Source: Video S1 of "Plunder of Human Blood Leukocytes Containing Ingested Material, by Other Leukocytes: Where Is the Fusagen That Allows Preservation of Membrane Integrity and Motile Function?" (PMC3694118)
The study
The authors use time-lapse phase-contrast videomicroscopy of live human blood leukocytes in sealed slide preparations. They feed zymosan particles to monocytes or to polymorphonuclear leukocytes (PMN, neutrophils), then add fresh leukocytes from the same donor and film how the cells behave.

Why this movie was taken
It is the example of a zymosan-fed monocyte filmed with PMN. Monocytes were given zymosan in 100% plasma for 2 h and washed, and autologous PMN were added. The cells are on methacrylate-coated glass at 33°C, filmed with a 40× objective. It is a single grey-scale phase-contrast view with no fluorescent marker. Zymosan appears as round, 3–4 µm particles with punctate black centres. The monocyte of interest contains 9 zymosan at the start. The printed clock runs from 15:24:51 to 16:25:39, about 61 min; the frames also carry the date 04-11-11 and "48H", which the paper does not explain. Many frames are duplicates. There is no scale bar.

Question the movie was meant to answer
What happens over time to the zymosan-containing monocyte, the PMN around it and the zymosan particles?

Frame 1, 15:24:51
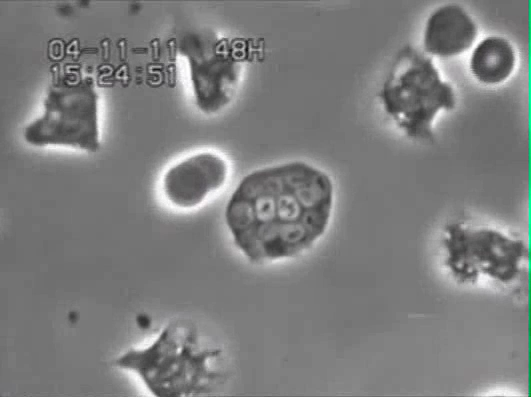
The monocyte at the centre has already finished its meal: several zymosan particles, nine by the authors' count, sit as round bodies with dark centres, packed through its cytoplasm. Zymosan is yeast cell wall, rich in β-glucan. From other work, plasma coats it with complement fragments, and monocytes engulf it through complement receptor 3 and dectin-1 into phagosomes that then fuse with lysosomes. The wall resists digestion, so the cargo persists.

Neutrophils normally crawl by pushing out an actin-rich front and retracting the rear, steering along gradients of attractants such as C5a and leukotriene B4. The experiment asks whether they respond to a phagocyte that already holds the particles, and what becomes of that cell and its cargo.

For now the monocyte appears intact, with a continuous, fairly smooth border and no obvious leading edge. The granular, irregular cells around it are probably the added PMN; their ruffled or spiky edges, and one drawn-out pointed end, suggest they are adherent and active. None touches the monocyte yet, and one frame cannot show whether any is heading for it. The smooth, agranular bodies, including those beside the monocyte, are probably red cells, and the small dark specks may be platelets.

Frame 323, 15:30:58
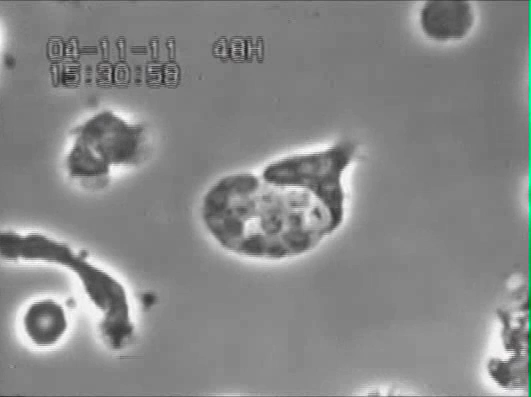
Neutrophils have now found the loaded monocyte, and one stays on it. Within about two minutes two PMN touch it from opposite sides; one has let go a minute later, while the other, probably the same cell throughout, spreads into broad contact, reaches outward, then curves an arm along the monocyte's flank. Another PMN comes very close and moves off. These brief visits show that meeting the monocyte does not guarantee attachment. Chemoattractants from the monocyte, or complement fragments on its surface engaging PMN integrins, could explain the arrivals and grip, but random crawling could also produce encounters.

The monocyte changes too: it is indented beneath the PMN, and its interior becomes patchier and paler around the zymosan. The PMN may be pulling or pressing on it, or the monocyte may be reorganising its phagosomes or beginning to suffer damage; overlap of the two cells could alter contrast. Its outline remains closed, and no zymosan has clearly changed hands.

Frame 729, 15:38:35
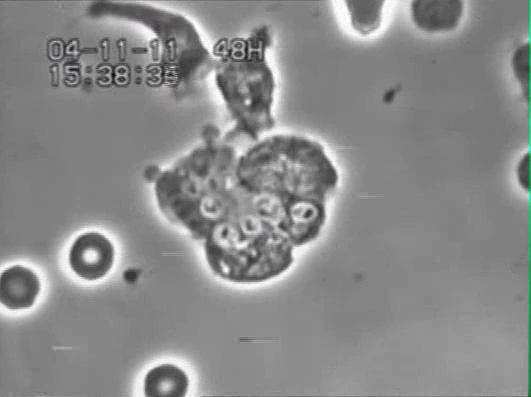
Neutrophils have gone from visiting the monocyte to besieging it, and one has probably taken part of its cargo. A second PMN settles on it by 15:33:28 and spreads; a third joins on the opposite flank between 15:34:50 and 15:36:05. All three remain, and a fourth now touches with its narrow tip. Others come close and leave, so recruitment is still selective or partly chance. The build-up fits a relay, known from neutrophil swarming, in which engaged PMN release leukotriene B4, but no signal is visible here.

The first PMN's dark cytoplasm now surrounds a sharply ringed zymosan that earlier lay at the monocyte's edge. This suggests transfer, though overlapping cells could mimic it. Other particles lie along the third PMN's border.

The monocyte is losing integrity: rounded blebs persist on its free margin and its central cytoplasm turns pale and even, making zymosan stand out. Membrane injury by PMN is likely, through traction, oxidants or proteases; death triggered by the cargo itself remains possible.

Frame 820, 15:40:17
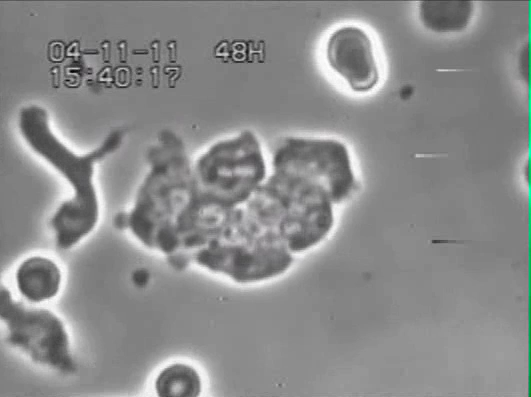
The fourth neutrophil has turned its tip contact into firm attachment, so four PMN now hold the monocyte. It first flattens across the cluster's edge, then by 15:39:29 pushes into the cleft between the blebbing part of the monocyte and the second PMN, rounding up there as it settles. Actin-driven protrusion plus integrin adhesion would explain this wedging. The second PMN becomes angular, and the whole cluster widens, consistent with the cells pulling or pushing the monocyte apart.

The monocyte's injury advances: a new bleb appears on its lower flank by 15:39:29, and those on its upper margin multiply into a clump. Blebs form where membrane detaches from its actin cortex, so support is probably failing more widely.

Another PMN passes within reach of a bleb but moves on, so attachment remains selective. The first PMN's zymosan stays in place through 15:39:50; later the particles blur, probably from focus or overlapping cells, so further transfer cannot be judged.

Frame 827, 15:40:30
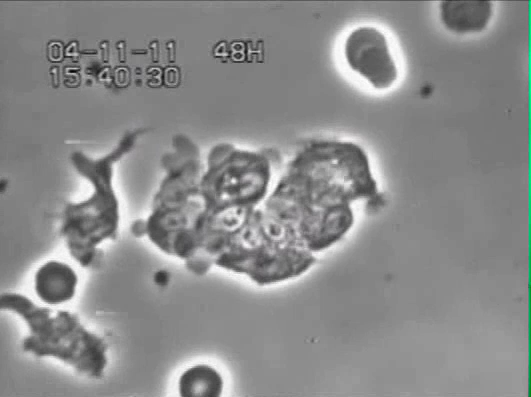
The free neutrophil beside the besieged monocyte is choosing one front over another. Within 13 seconds its long upper arm shortens to a stub while cytoplasm flows into the opposite end, which broadens into a ruffled lamella with fine spikes; the thin side process stays put, probably still adherent. Competing fronts of this kind are usually resolved by Rac-driven actin growth at the winner and myosin contraction at the loser. The winning front points past the monocyte, toward a red cell, so this PMN is not clearly being recruited.

At the cluster, all four PMN hold on. Pale rounded protrusions appear beside the wedged PMN, first on one side and then on the other. They may be new monocyte blebs squeezed out around it or the PMN's own thin lamellae. With sharper focus, several ringed, dark-centred zymosan reappear in the pale middle, so much of the cargo probably remains in the monocyte. No new transfer is visible.

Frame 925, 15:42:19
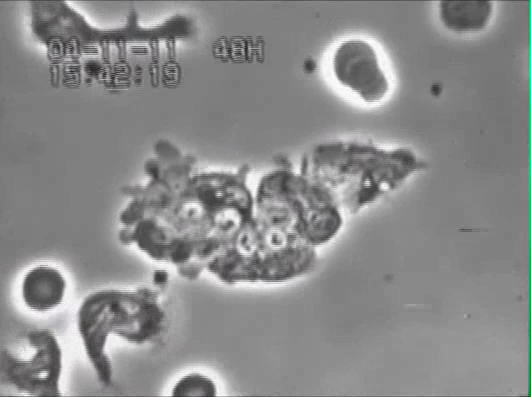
One neutrophil, the second to settle, is now crawling off the besieged monocyte while the others hold on. It retracts its early outer process, then extends a ruffled front away from the cluster, drawing into a tapered body still joined by a thin, pale stretch. Adhesion is therefore reversible even after minutes of contact. No ringed zymosan is clear inside it, whereas the first PMN, now more exposed, still holds one, strengthening the case for transfer.

The monocyte keeps deteriorating: the single bleb on its outer flank becomes a row, suggesting spreading loss of cortical support. Several zymosan remain sharply ringed in its pale centre, and the fourth PMN's dark cytoplasm flattens and curves around one, possibly beginning engulfment.

I misjudged the free PMN: its apparent winning front soon lost, and it left the opposite way, trailing a knobbed tail. Another PMN arrives from below and bends its broad, ruffled front toward the monocyte's blebs, consistent with chemotaxis, though without contact yet.

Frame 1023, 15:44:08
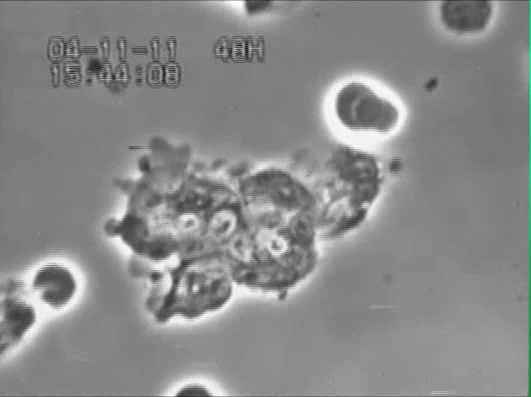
The siege gains a fifth neutrophil, which reaches the monocyte's side of the cluster after resolving a conflict between fronts. It first draws up beside the blebbing flank, then by 15:43:14 stretches between two opposing protrusions, one leading away from the cluster. The away-pointing arm shrinks to a stub by 15:43:34, while the other front reaches the cluster's lower edge; by 15:44:08 the cell has gathered into broad contact there. Such a reversal suggests that a local cue or adhesion favoured the cluster-side front, though chance contact remains possible.

I called the second PMN's departure too early: it retracts its outer taper, broadens and stays joined by the pale stretch. The notch between the neighbouring PMN closes as the cluster compacts.

Some blebs on the monocyte's outer flank have been resorbed or merged, leaving one prominent round one, so bleb number alone does not track injury. Two sharply ringed zymosan now lie side by side in the hollow of the fourth PMN's dark cytoplasm, which may be the start of their uptake. Others stay in the pale centre, and the first PMN keeps its own particle at its outer edge, less sharply ringed.

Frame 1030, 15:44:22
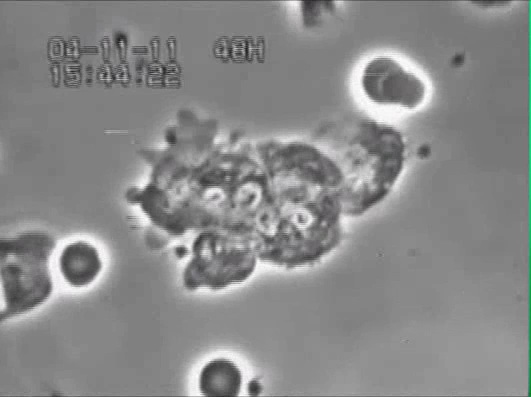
The siege holds over these 14 seconds, with the attached neutrophils consolidating rather than gaining or losing members; the common displacement of all cells is a stage move, not migration. The fifth PMN withdraws its thin outer flap and gathers into a compact, folded body against the monocyte's side of the cluster. It is probably contracting its free edge through myosin while its contact stays adherent. The second PMN's lower end fills out and rounds where it meets the cluster, further evidence that it has not left.

A free PMN shows the selectivity: its tip, which had overlapped or indented a red cell, draws back by 15:44:15. The red cell regains a round outline, and the PMN then presents a broad front. An unopsonised red cell probably offers no lasting grip.

The monocyte keeps its prominent bleb and upper bleb clump. The four ringed zymosan hold their relative positions: two in the hollow of the fourth PMN, two in the pale centre beside the third. The first PMN's own particle also stays at its outer edge, so no new transfer is visible.

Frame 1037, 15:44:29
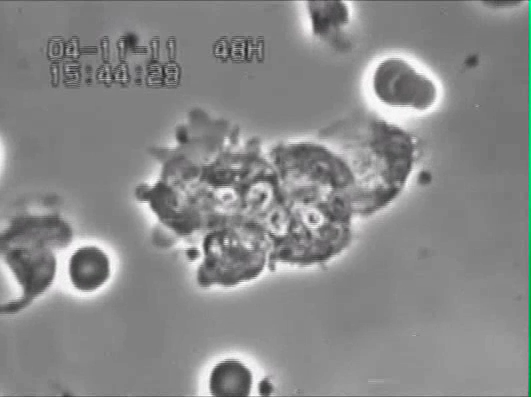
The free neutrophil beside the single red cell is turning its front rather than engaging that cell. In 7 seconds its broad face splits: the upper part pushes out a blunt lobe past the red cell's shoulder, while the lower flank draws back, opening a gap. Faint, dark-tipped ruffles appear beyond its upper edge, probably thin lamella lifting off the glass. Local actin growth at one corner, with contraction elsewhere, would explain such a quick reshaping. The red cell stays round, so it still appears to be an obstacle, not a target. The lobe points roughly toward the monocyte's blebbing side, but so brief an extension cannot establish chemotaxis.

At the cluster, all five PMN remain attached. The fifth fills out against its neighbours, further closing the cleft above it, consistent with tightening adhesion. The monocyte keeps its prominent bleb and upper clump. The four ringed zymosan keep their arrangement, so there is no visible new transfer.

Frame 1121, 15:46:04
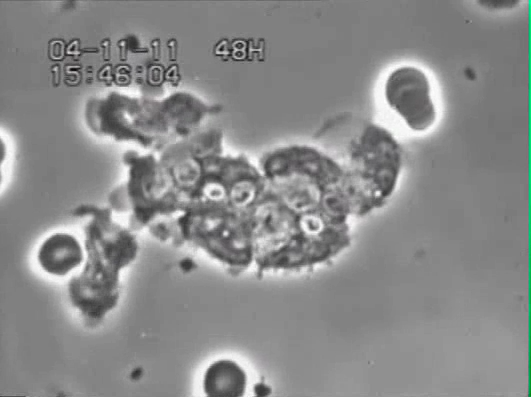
Two more neutrophils reach the besieged monocyte without settling, while one already attached begins to take its cargo. The PMN beside the red cell pulls its tail free and turns its front to the monocyte's blebbing flank, strengthening the case for chemotaxis. By 15:45:16 it is also growing a second front, which indents the red cell at 15:45:30; the monocyte-side arm then thins, and cytoplasm drains into the other end, probably by myosin contraction. A second PMN crawls into the cluster's upper notch, spreads across the bleb clump, then gathers on its far side. The clump is left pale and blunt; the PMN may have flattened it or carried pieces off, though blebs can also retract.

The fourth PMN is now closing over the two ringed zymosan in its hollow: by 15:45:43 its dark cytoplasm rims both. A third, larger ring emerges at its border with the blebbing part. This fits phagocytosis of particles exposed by the failing monocyte, probably through complement receptor 3, though overlap is not excluded.

New blebs on the lower flank show that membrane injury continues. The five attached PMN stay, with the fifth flattening along the cluster.

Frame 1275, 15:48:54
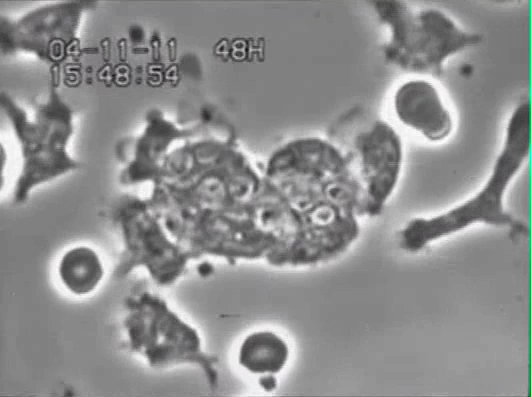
The fourth neutrophil becomes the chief taker of the cargo while the monocyte's blebbing part is emptied and collapses. The larger ring and an oblong particle beside it, both lying in the blebbing part, are drawn into the fourth PMN's dark cytoplasm by about 15:47:46, joining the two it had begun to enclose. A clear gap then opens between this PMN and the monocyte's outer part, which is now dark, angular and knobbed, as if contracted and stripped of contents. Four particles inside one smooth-edged dark cell make phagocytosis much likelier than overlap.

The PMN beside the red cell has reversed again and become the sixth to settle, so its stay shows that early retreat does not predict refusal. Its arm reaches the lower flank by 15:46:31 and spreads as a ruffled front over the blebs by 15:46:58. The body follows and lies along the flank, beside a ringed zymosan, by 15:48:27, leaving a wispy trailing edge; integrin grip in front with myosin contraction behind would explain this.

The other visitor crawls away, and several more PMN appear. One leaves a red cell with its ruffled front toward the cluster, fitting a stronger attractant relay.

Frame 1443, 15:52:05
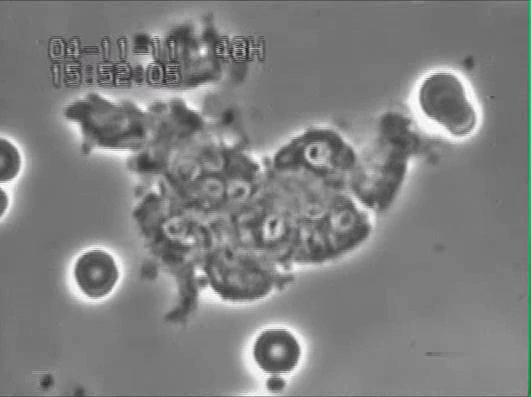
The siege is turning into redistribution of the cargo. The PMN capping the upper lobe is the one that attached first, and the particle it took early swings from its outer edge to deep within its dark cytoplasm by 15:50:02; this is movement inside a phagocyte, not a fresh transfer. The sixth PMN, whose zymosan had lain along its border, wraps more fully around that particle by 15:51:37, which does look like uptake from the failing monocyte, probably through complement receptor 3, though overlap is still possible. The fourth PMN keeps its four particles together.

Recruitment continues. The PMN with the trailing tail crawls beneath the cluster to the far lobe, turns back, then spreads along the underside and rounds up there, becoming the seventh. Another arrives past the blebbing side and, by 15:52:05, contacts the dark, knobbed remnant.

That remnant had barely changed shape for nearly three minutes while the PMN around it moved, so it has probably lost active contractility. The remaining zymosan lies mid-mass and among the lower PMN, where ownership is unclear.

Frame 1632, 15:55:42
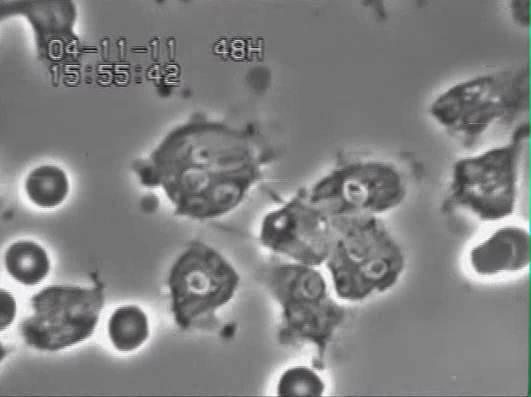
The siege breaks up, and its outcome becomes readable: the zymosan now lies in separate neutrophils and the monocyte is no longer one cell. Clefts open by 15:52:46 and widen. The second PMN leaves without visible zymosan, so not every besieger is rewarded. The sixth pulls free around one ringed particle by 15:54:28; the first holds one, the third about two, and another lower PMN one.

The fourth PMN has the largest share, its four particles plus probably a fifth. It spreads a pale, smooth dome up against the knobbed monocyte remnant, which is drawn out into a dark arc along its rim by 15:54:07. Within the dome a dark-centred body gains a bright ring by 15:54:55, perhaps a zymosan taken from the remnant. By 15:55:08 this carrier is rounded and separate.

What is left of the monocyte appears to be that rim fragment with its knobs, pale granular material among the grouped PMN, and fine strands stretched between them. Such dismemberment implies death, though no viability marker confirms it. In other work, neutrophils kill antibody-coated tumour cells by tearing off membrane, using CD11b/CD18 (PMC10742634).

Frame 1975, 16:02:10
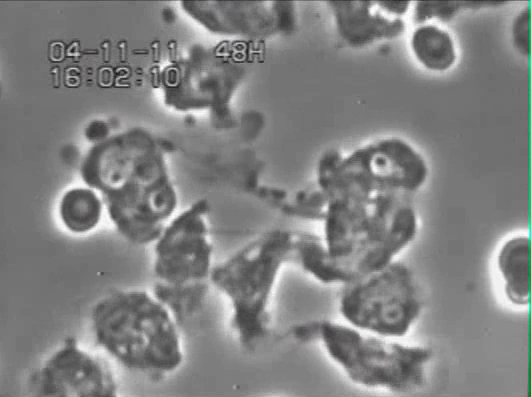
The fourth neutrophil consolidates as the main carrier: its pale dome subsides by 15:57:52, and it draws into a smaller, two-lobed body with several zymosan still inside. Retraction of the spread lamella by cortical contraction would explain this, and pulling by neighbours could add to it. The dark monocyte fragment and its knobs stay on its rim. The strands between it and the PMN group lengthen and stay taut through 16:01:09, as stretched monocyte membrane would; the upper one then looks beaded and partly broken, and the lower one very faint.

Other carriers stay motile. The sixth PMN crawls off with its particle, and the lower PMN with one particle leaves too, by about 15:58:30. At least two grouped PMN, the first and third, keep ringed zymosan around the pale residue.

Attraction to that residue persists. A PMN without clear zymosan slips out beneath the strands by 15:58:33, but a newcomer follows the group's outer margin, wedges in by 16:00:01, and the PMN draw together again. Another lies along the main carrier's flank at 16:01:09, but a minute later only a PMN at its lower tip remains close.

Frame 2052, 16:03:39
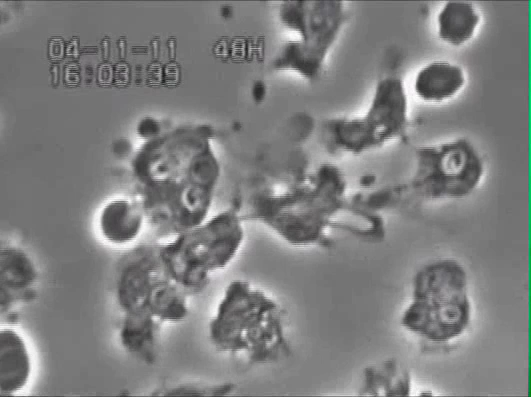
The neutrophil group disperses from the monocyte's residue, leaving mostly beaded debris and strands, while PMN gather around the main carrier. By 16:02:52 one grouped PMN pulls free and crawls back along the strands, ending spread across the beaded debris beside a narrow loop in the strands. Another separates from its zymosan-bearing neighbour by 16:03:25. The two carriers above and below the group's former site, the first and third PMN, each still show a ringed particle, so separation does not make them release it. That little coherent cell body is left between them strengthens the case that the monocyte was torn apart.

Another PMN comes down from above, presses against the main carrier's flank by 16:03:12, then slides to its lower tip; a second pushes a broad ruffled front there, trailing a rounded rear. The PMN previously at that tip leaves. Renewed attractant release from the carrier or the monocyte fragment on its rim would fit, but so would random search.

The main carrier keeps at least three ringed zymosan. The adjacent red cell becomes notched on the facing side and is briefly drawn toward it, suggesting a gripping protrusion. The lower strand is taut again by 16:02:52.

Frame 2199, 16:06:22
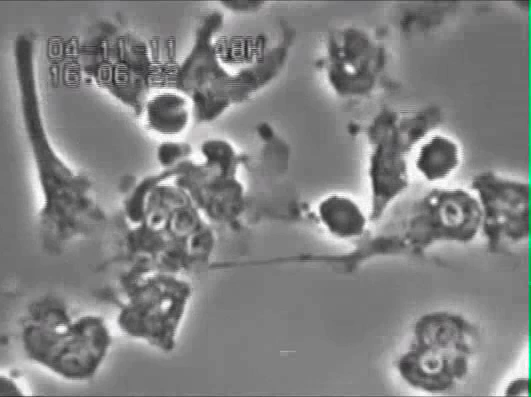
Neutrophils release the main carrier and then close on it again, so crowding comes in waves. The PMN at its lower tip pull away by 16:04:34, and at 16:05:00 it is almost bare, rounded, with ringed zymosan still inside. Another PMN then touches its lower edge with a narrow tip and broadens there. One coming from above presses on its upper side by 16:06:22, and a third, drawn out behind a long tail that is probably still adherent, spreads its ruffled front toward the flank. Arrivals from several sides favour renewed attractant release over random search.

The monocyte fragment on the carrier's rim starts to peel away: from about 16:05:21 it stands off as a dark curved strip with a clear gap beneath, one end toward the upper strand. Its separation shows that it was lying against the carrier and had not been engulfed. At least three ringed zymosan remain in the carrier, with no clear new transfer.

The lower strand stays taut between this carrier and the first zymosan-bearing PMN, even after another PMN crawls across its far end, so it is a durable tether. That crossing changes the narrow loop into a branched junction.

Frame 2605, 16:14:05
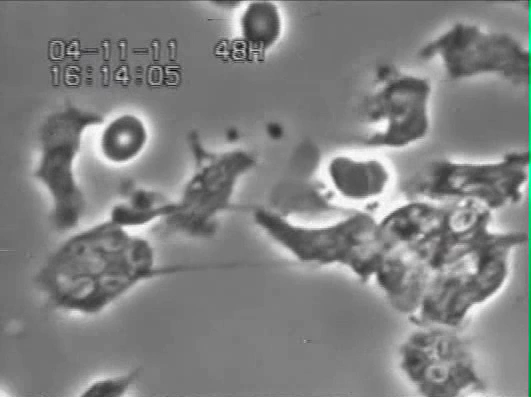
Neutrophil attraction has shifted from the main carrier to the first PMN, which holds a single particle. The main carrier is bare by 16:08:59 and no PMN settles on it afterwards, although several crawl over the debris and strands nearby. PMN instead visit the first carrier repeatedly, and by 16:14:05 several are pressed around it while its ringed particle remains visible. The ingested zymosan, or a PMN activated by it, may now be the source of attractant such as leukotriene B4, although monocyte debris at the strand junction could also contribute.

The main carrier is clearly alive: it still holds several zymosan, pushes out a ruffled lamella from 16:08:04, and is drawn out away from the strands at 16:10:48. It rounds up, then flattens and lengthens again from 16:12:50. Actin-driven protrusion with a load of at least four particles shows that taking the largest share has not disabled this neutrophil. The dark strip of monocyte comes off its upper side, except for contact at one end, and stays joined to the upper strand.

The lower strand still holds its rear. At 16:11:35 a wide open loop joins the upper debris to this strand, consistent with stretched monocyte membrane.

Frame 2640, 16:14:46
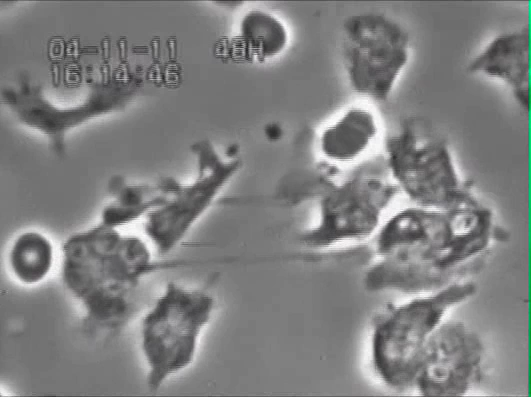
Neutrophil attraction is being shared between carriers of the monocyte's cargo. One PMN peels off the lower side of the crowded first carrier, crawls down with a trailing tail, and by 16:14:46 lies against a second carrier, whose ringed zymosan stays visible. Attractant from both carriers could explain the switch, though the second was close enough for a chance encounter. The first carrier keeps its ringed particle as the crowd loosens. The PMN beside the strands retracts its long tapered end and spreads apart from it, while the upper PMN swings a ruffled front toward the paired red cells, its rear still near the particle.

The main carrier repolarises within 41 seconds: it withdraws its far edge and pushes out a lower lobe fringed by thin ruffles. Such quick remodelling shows working actin and contraction in this loaded neutrophil, but also that it is not yet crawling steadily away. Its lower strand stays taut. Another PMN approaches from below, without contact, and the PMN on the debris narrows its tip toward the carrier's strand side, so renewed interest in it is possible.

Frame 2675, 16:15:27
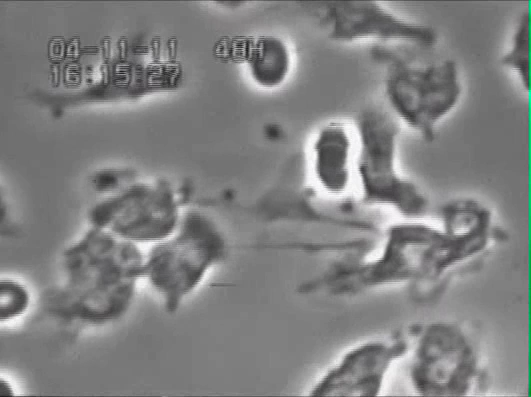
Neutrophil interest swings back to the main carrier, as the crowd around the other two breaks up. The PMN on the debris retracts its hooked tip and gathers into a compact body over the dark monocyte strip, against the main carrier's upper side, while the PMN from below broadens, touches the strand side by 16:15:13 and stays there. Renewed attractant from the carrier or the monocyte debris could explain both, though short distances leave room for chance.

The main carrier extends its ruffled lower lobe away from these two cells, and several zymosan remain inside. This is ordinary neutrophil protrusion; retreat from the PMN is only a guess. The lower strand now runs up to the new PMN's flank, probably pushed aside or crossed by it.

Around the first carrier, one PMN rounds up and leaves, trailing a short tail, while another stretches beside the paired red cells, which are briefly notched. The visitor to the second carrier also separates. This weakens my idea that both carriers were holding neutrophils by attraction. Both keep their ringed particles.

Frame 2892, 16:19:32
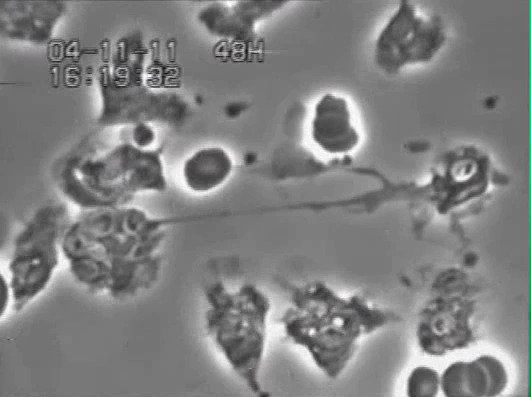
The main carrier remains active with its large share of the cargo, while the first carrier appears to have shut down. The PMN on the main carrier's strand side is gone by 16:16:08. The carrier then spreads out, and by 16:18:51 at least five ringed zymosan are clear inside it, over half of the nine counted at the start. Its ruffled outline shows a neutrophil still able to move, though held by a taut strand.

Once its last neighbour peels away at 16:16:48, the first carrier barely changes for nearly three minutes: the same dark, angular outline and rigid spikes persist around its bright-ringed particle. That is unusual for a PMN and suggests lost motility, perhaps dying; firm anchorage is possible. Because the outline hardened as the crowd thinned, injury by the neighbours is also possible. No crowd reforms.

Several PMN gather briefly among the red cells, separate the pair, then disperse as the pair rejoins, so clustering does not require a carrier. The dark monocyte strip on the main carrier is pulled upright at about 16:17:15 as a PMN withdraws along it. By 16:19:32 one PMN covers that upper side and another lies close to its outer flank, so interest returns.

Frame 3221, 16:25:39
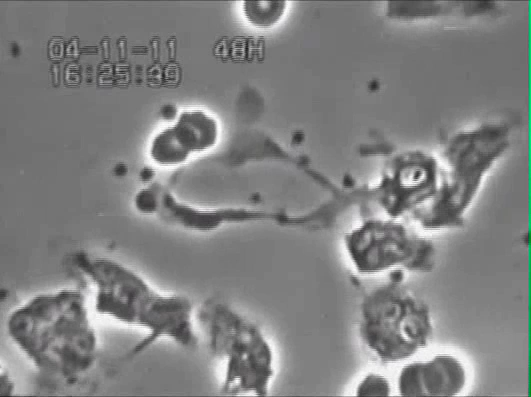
The main carrier, a neutrophil with much of the stolen zymosan, breaks its tether and crawls away. It is still joined to the strand at 16:21:35, while a PMN crosses beside it; by 16:22:35 it has separated, and the gap then widens. It still holds at least four ringed zymosan at 16:23:37, though they are hard to resolve by 16:25:39. Its own contraction probably snapped or shed the adherent strand, perhaps helped by the PMN. The dark monocyte strip stays behind and swings into line with the strand between 16:22:22 and 16:22:42, showing that it is passive, tensioned debris with no cell body.

At least two other PMN with ringed bodies crawl nearby, one trailing its particle in a rounded tail and one beside the main carrier. Where they got them cannot be told, but ingested particles do not by themselves stop locomotion.

PMN still explore the strands, and one after another touches the first carrier without settling. It remains fixed around its particle, supporting lost motility. The second carrier still shows two ringed bodies by 16:24:45, and stretches and rounds up. The neutrophils have thus taken the cargo, and of the monocyte only strands and fragments remain recognisable.

